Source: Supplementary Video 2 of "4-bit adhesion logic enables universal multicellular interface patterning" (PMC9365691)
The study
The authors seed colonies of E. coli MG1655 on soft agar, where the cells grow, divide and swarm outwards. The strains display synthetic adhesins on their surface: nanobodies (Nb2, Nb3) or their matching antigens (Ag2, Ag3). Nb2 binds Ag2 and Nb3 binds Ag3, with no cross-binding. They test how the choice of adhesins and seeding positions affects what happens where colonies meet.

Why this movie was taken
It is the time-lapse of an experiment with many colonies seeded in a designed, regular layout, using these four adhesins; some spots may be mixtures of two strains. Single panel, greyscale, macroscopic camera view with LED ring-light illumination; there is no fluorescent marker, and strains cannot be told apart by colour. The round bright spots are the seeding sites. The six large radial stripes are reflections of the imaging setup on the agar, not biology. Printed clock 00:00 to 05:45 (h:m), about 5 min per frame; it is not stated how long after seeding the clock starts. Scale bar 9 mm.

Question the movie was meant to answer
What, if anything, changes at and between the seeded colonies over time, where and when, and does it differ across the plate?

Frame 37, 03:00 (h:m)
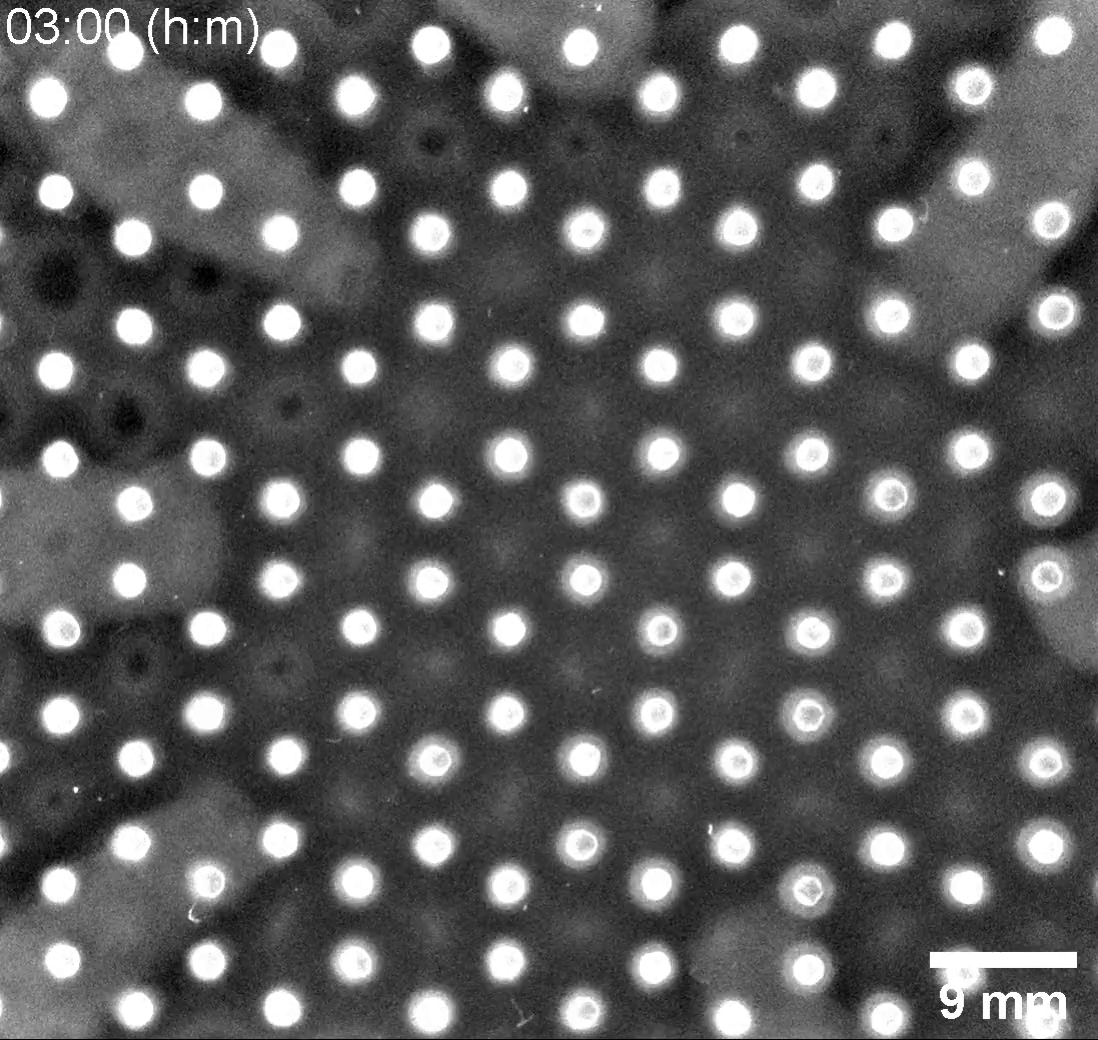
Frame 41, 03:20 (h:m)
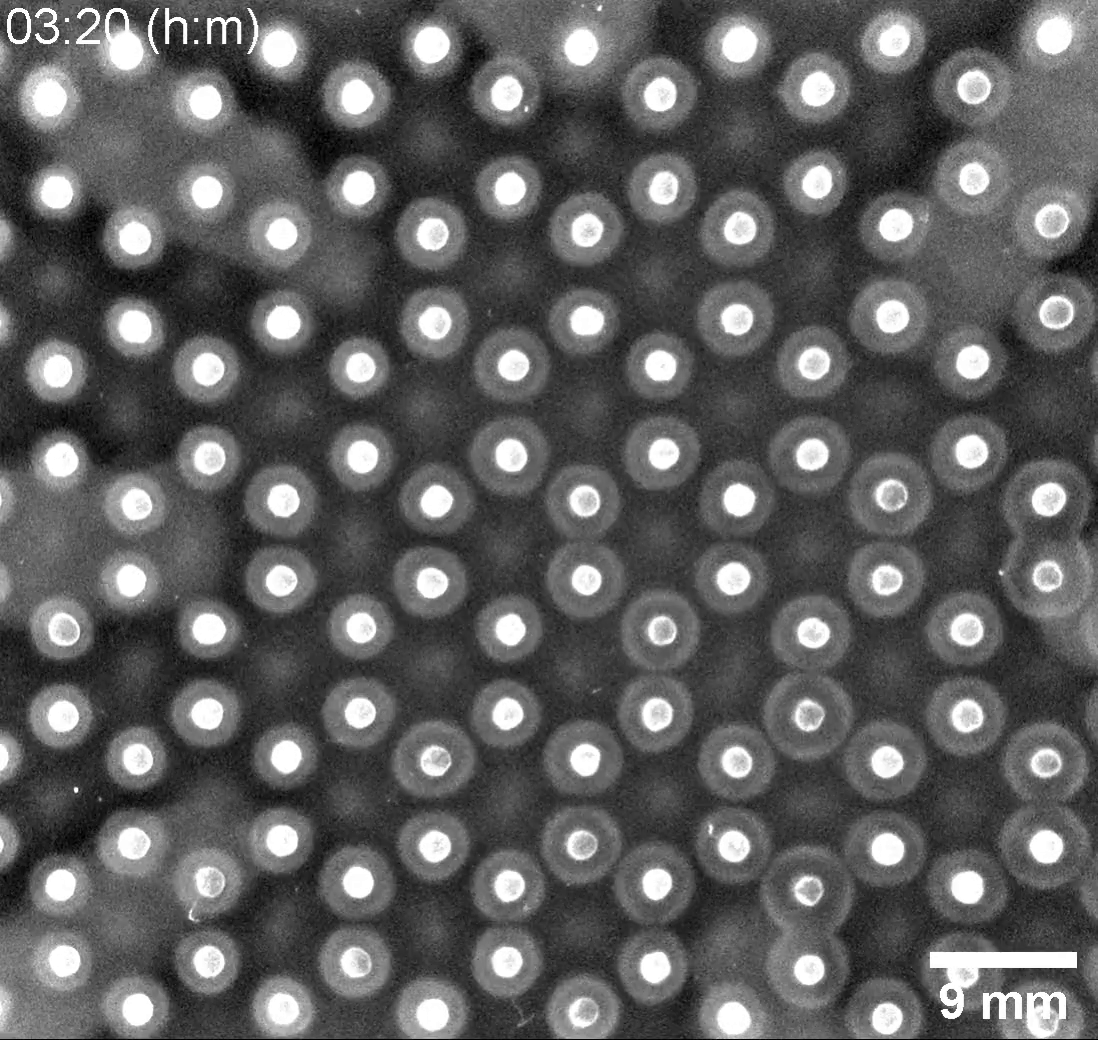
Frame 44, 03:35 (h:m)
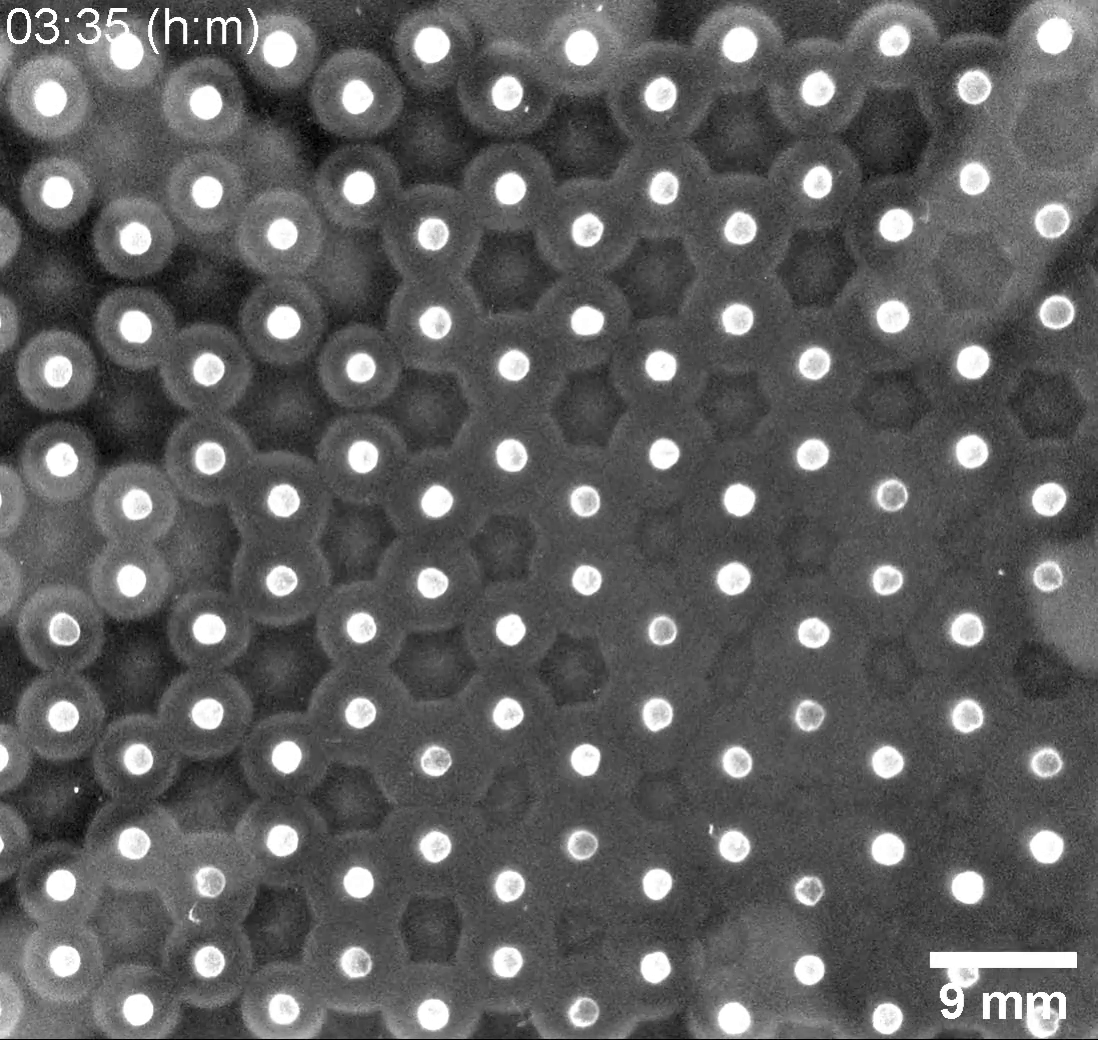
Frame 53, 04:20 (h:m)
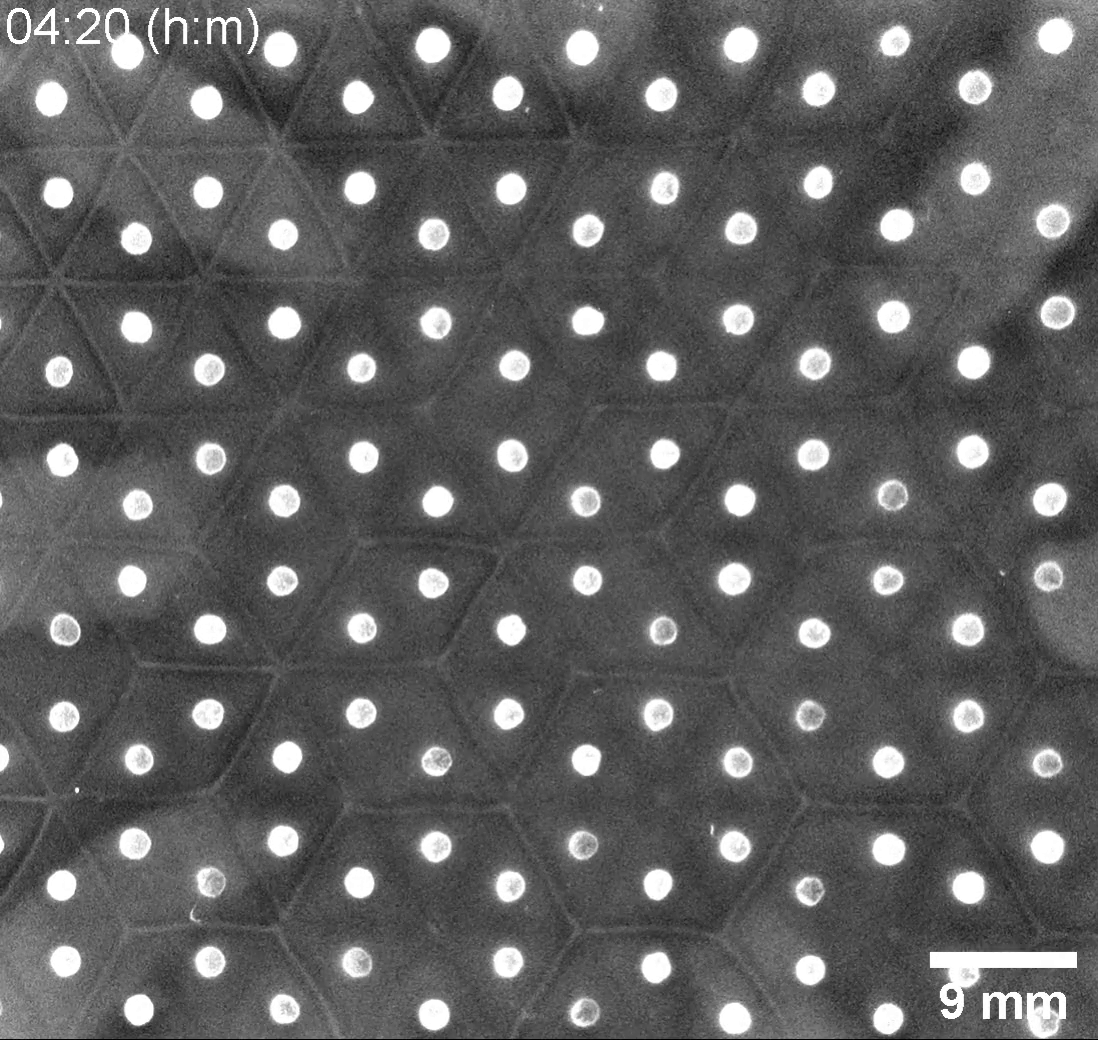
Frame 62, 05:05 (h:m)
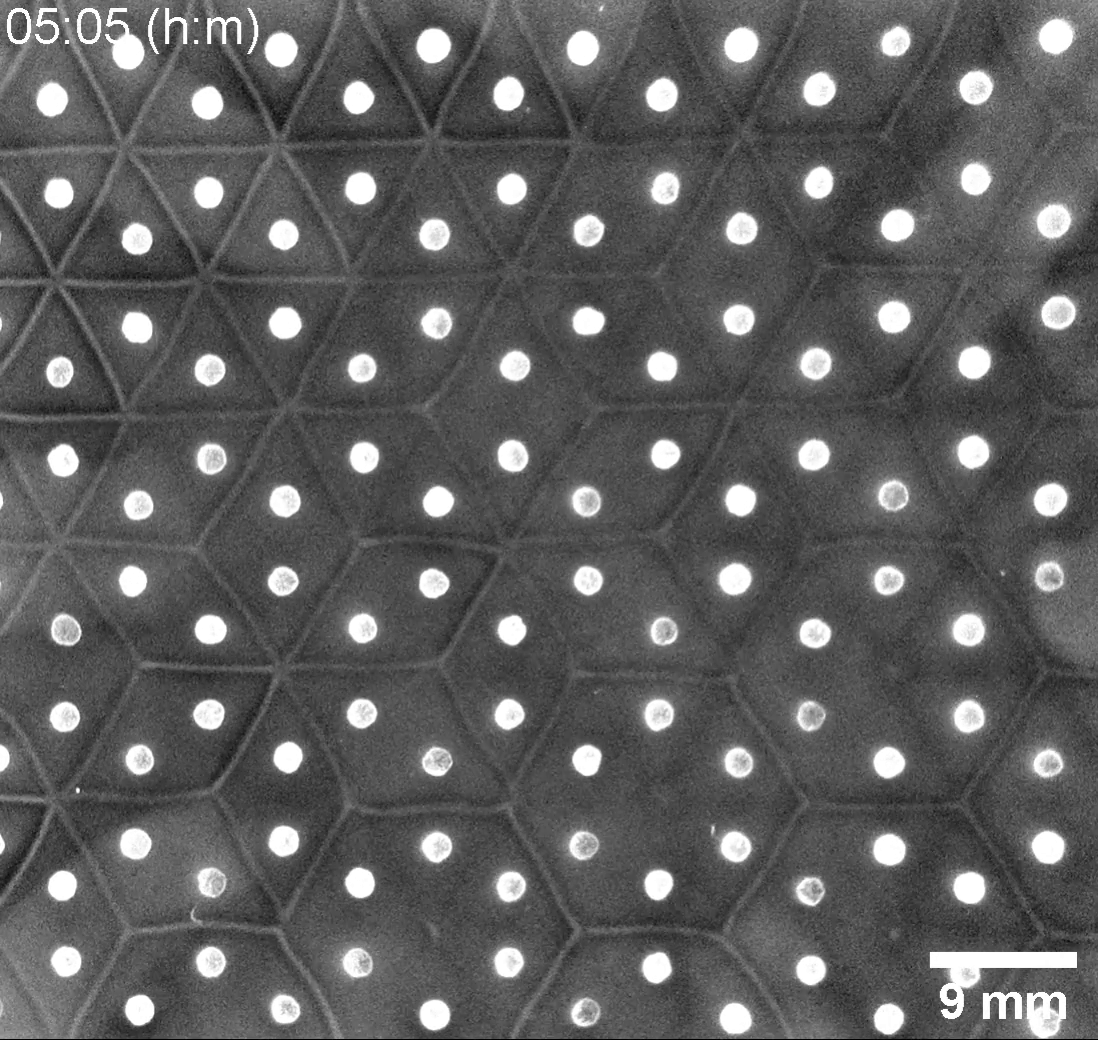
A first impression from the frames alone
Seams appear nearly together although the dense fronts met at staggered times. Seen: dense discs close from lower right to upper left. Much of the right half is merged at 03:35, while upper-left islands are still open at 03:45. Yet seams become visible in both upper-left and lower-left/central territories in the same window, about 03:55 to 04:05. The upper left therefore goes from closure to seam in about 10 to 15 min, while earlier-merged regions take longer. The notes treat the delay as time for cells to accumulate after contact, which would predict staggered seams. Inference: a plate-wide cue may gate seam visibility, such as falling motility, nutrient or oxygen exhaustion, or a threshold lawn density. Alternatively, adhesion may begin with the first faint band. Five-minute sampling and faint early contrast limit the timing.

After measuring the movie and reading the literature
Seams mostly follow contact; brighter ones show sooner
Lines between touching bacterial colonies seem to appear together across the plate, mainly because the last colonies to touch build the brightest lines; allowing for brightness, lines on average start later where colonies meet later, though single lines vary too much to be predicted from contact time.

Colonies of swarming E. coli grow out, meet, and leave a bright seam where matching adhesins meet. The first reader saw fronts meet at staggered times while seams seemed to appear together, and suggested a plate-wide cue.

The appearance is real on this one plate. Of 148 contacts, 94 form seams and 54 stay silent. Seam-forming contacts occur at 199-215 min (10th-90th percentile). Upper-left seams (13) become visible 15 min after contact and lower-central ones (15) after 35 min, so both show at 231-236 min.

First, what goes against simple contact timing. A seam's own contact predicts its 25 % onset better than a shared clock in only 50 of 94 cases, and its 50 % onset in 38 of 94. Curves align best when shifted by 0.6 [0.4, 0.9] of the contact lag. After removing plate position, the 50 % onset no longer tracks contact (p 0.16). The constant delay that would have refuted the finding outright is therefore not shown. The decisive test, seeding at staggered times, cannot be run on this movie.

Even so, a shared start fails. Upper-left seams end 2.5 times stronger, so they cross any fixed brightness level sooner. Relative to their own final strength they are later: 25 % at 247 against 239 min. Over 83 stronger seams, 25 % onset moves 0.79 min [0.52, 1.05] per minute of contact, and similarly within each simulated strength class. I simulated different mixtures of contact and shared timing, with measured strengths and noise and an assumed 6 min scatter. A shared start reproduces 0 of 6 measured statistics, 80 % contact timing 6, and 100 % contact timing 5.

In the two-colony movie, half-maximal contrast spreads along one seam behind the front (slope 0.78 [0.67, 1.0]; 25 % onset less so, 0.50). The non-adhesive pair forms no bright line. Seven seams in Video 9 are inconclusive.

The cause is inferred. The paper describes immobile clusters as local sinks, and in its two-wave simulation the full interface forms when the second wave arrives. Its seeding plan contains mixtures, and its two simulated seam strengths explain about a twofold difference. A left-right strength gradient remains unexplained, and images were contrast-processed, so grey levels are not cell numbers.

In short, the synchrony is mainly an effect of unequal seam strength. Contact sets much of the average timing; a modest shared component remains open.

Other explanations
1. Purely plate-wide start: under 5 %. For: shared clock predicts visible onset of single seams better (57 of 94) . Against: simulated shared start reproduces 0 of 6 statistics with or without scatter; Video 1 seam onset spreads along the line with the front. 2. Contact timing plus a modest shared or time-dependent component: about 40 %, overlaps the best explanation. For: 60-80 % contact dependence fits 4-6 of 6 statistics, collapse 0.6, 50 % slope 0.56. Against: start slope near 1; contact-time error also flattens slopes. 3. Seam begins with the first faint band: cannot be separated; bands and dense contacts co-vary (rho 0.76); 25 % onset rho 0.33 with band, 0.40 with dense front, 54 seams. 4. Position on the plate (for example illumination) rather than contact: not excluded for strength (amplitude falls with x, rho -0.72). For timing, removing linear position leaves rho 0.36 (25 %) and 0.49 (start), but 0.16, p 0.16, at 50 %.

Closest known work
PMC9365691 (source; opened, passages, four figures and supplement pages): same movie; already describes and models local, contact-triggered adhesion set by wave arrival. Left as new: only the contact-by-contact timing and the demonstration that seam strength creates the apparent synchrony, a measurement point. PMC10978900 (opened, passages): borders between swimming E. coli colonies, attributed to a diffusible inhibitor; same meeting geometry, but not adhesion seams, and no contact-to-border delays in the passages read. PMC6170782, PMC10269875 (not opened, openings only): E. coli adhesion-driven aggregation, no interface timing seen.

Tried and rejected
Crashed run, repeated. Fixed-contrast onset rejected as a clock: it follows strength, and its slope within classes is -1.18 [-2.55, -0.03] and 0.05 [-0.32, 0.53]. The first simulation built its growth curve from contact-aligned data, which favours a constant delay, and predicted a 25 % rho of 0.82 where 0.47 was measured for the stronger seams; replaced by matched curves plus scatter. Without scatter no setting fits all six. Full contact dependence misses the 50 % slope (predicted 0.69-1.13, found 0.56). Back-extrapolated starts sometimes precede contact (10th percentile delay -8 min). First band usable at 85 of 148 contacts. Video 1, 25 % onset slope only 0.50 [0.20, 0.67]. Video 9, 7 seams: 50 % rho 0.92, p 0.003; 25 % rho 0.32, p 0.49. Composition as sole cause of the strength gradient rejected: it gives about twofold (24.3 against 12.7) but is unrelated to contact time (rho 0.07).

